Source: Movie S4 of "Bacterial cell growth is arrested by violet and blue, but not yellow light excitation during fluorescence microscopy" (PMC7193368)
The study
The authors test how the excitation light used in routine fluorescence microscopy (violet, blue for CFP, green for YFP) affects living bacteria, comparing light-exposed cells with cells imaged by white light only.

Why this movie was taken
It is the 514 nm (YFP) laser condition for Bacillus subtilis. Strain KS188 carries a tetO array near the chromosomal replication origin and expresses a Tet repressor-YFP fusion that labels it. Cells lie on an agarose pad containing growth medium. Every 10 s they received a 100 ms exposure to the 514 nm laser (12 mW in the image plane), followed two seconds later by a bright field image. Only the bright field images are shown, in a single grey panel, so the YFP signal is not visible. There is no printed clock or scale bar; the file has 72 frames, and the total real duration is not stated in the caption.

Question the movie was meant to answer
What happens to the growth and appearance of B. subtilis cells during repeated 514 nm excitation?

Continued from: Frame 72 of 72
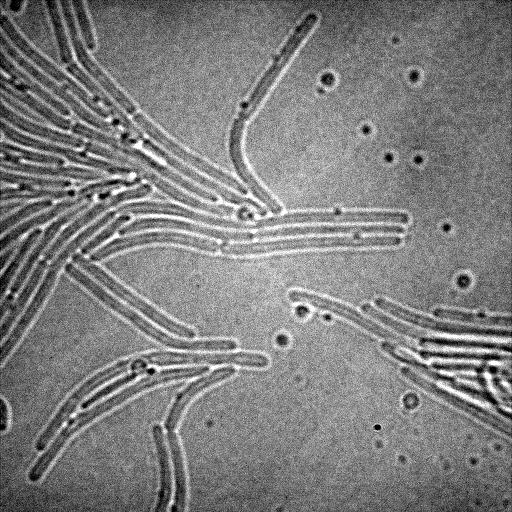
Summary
B. subtilis* rods lengthen by inserting peptidoglycan along the cylinder while turgor stretches the wall. Chained, crowded cells turn that growth into pushing, sliding and bending. Assuming one frame per 10 s, the movie lasts nearly 12 minutes.

The small colony's files pushed outward throughout: by about half a cell width by frame 13 (2 min), and by frame 72 by two and a half to three and a half widths at most poles and four at the leading rod, which met a particle and curved over it.

The large colony grew as steadily, though its free ends moved less. The bundle's tips advanced by 0.6 to 1.4 cell widths, while the base of its lowest file slipped back by 0.9. An arched chain's inner tip and the lower chain's poles moved about 1.3. The isolated chain moved apart at both ends, gaining about 7% in length, with visible intermediate steps at frames 35 (6 min) and 53 (9 min). Widths and outlines stayed intact, and I saw no clear new septum or lysis.

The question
Under repeated 514 nm pulses, cells keep elongating and look normal. They remain smooth, even-width rods without collapse, bulging, shrinkage or lysis. Frames 1, 35 and 72 show this best.

Growth is slow but unbroken. The isolated chain's 7% implies a doubling time near two hours, and neither it nor the leading rod slowed in the second half. The study's white-light movie is the useful comparison: there, chains gain about 2 to 6% in 12 minutes, so the exposed cells grow no more slowly than unexposed ones, and the slowness probably belongs to the pad. Under 445 nm light, in contrast, cells in the study's other movies stop elongating and then shorten, a response absent here.

The movie therefore answers the question well for appearance and continued growth. A mild inhibition cannot be excluded, because the control is another field with no matched growth stage, and long-term viability is untested. The field is also recognisably the one in the study's Movie S2, where the colonies have grown further although the caption names another strain, so one strain label may be wrong.

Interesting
1. The lower chain folds at a cell junction. Between frames 1 and 72 its upper rod tilts by about 14 degrees, from 30 to 43 degrees off the chain's near-vertical lower part, as its pole slides along the arched chain and the junction is pushed from below. Septal joints may act as hinges when growth is confined. I am fairly sure of the bending, less of the cause. Membrane staining and tracking junction angles in free and confined chains would test it.

2. Deep in the large colony, where files converge, a rod becomes much darker with a bright flank between frames 19 and 53, while the bundle's contrast hardly changes. It is probably being squeezed out of the plane, as in compressed *E. coli* microcolonies [PMC4208374]. I am moderately sure. The curved, high-contrast cells deep in the small colony are different: they were carried in from beyond the edge of view. Confocal stacks of membrane-stained cells would test the tilting.

3. The bundle's three tips start nearly level and end staggered by up to almost a cell width, with the outermost file beside the isolated chain ahead. The lowest file nevertheless lengthened by about 6%, much of it by slipping inward at its base, so unequal slipping can explain at least part of the stagger. I am fairly sure for that file, less for the others, whose bases are crowded. Pulse-labelling new wall with fluorescent D-amino acids and tracking both ends would separate growth from slipping.

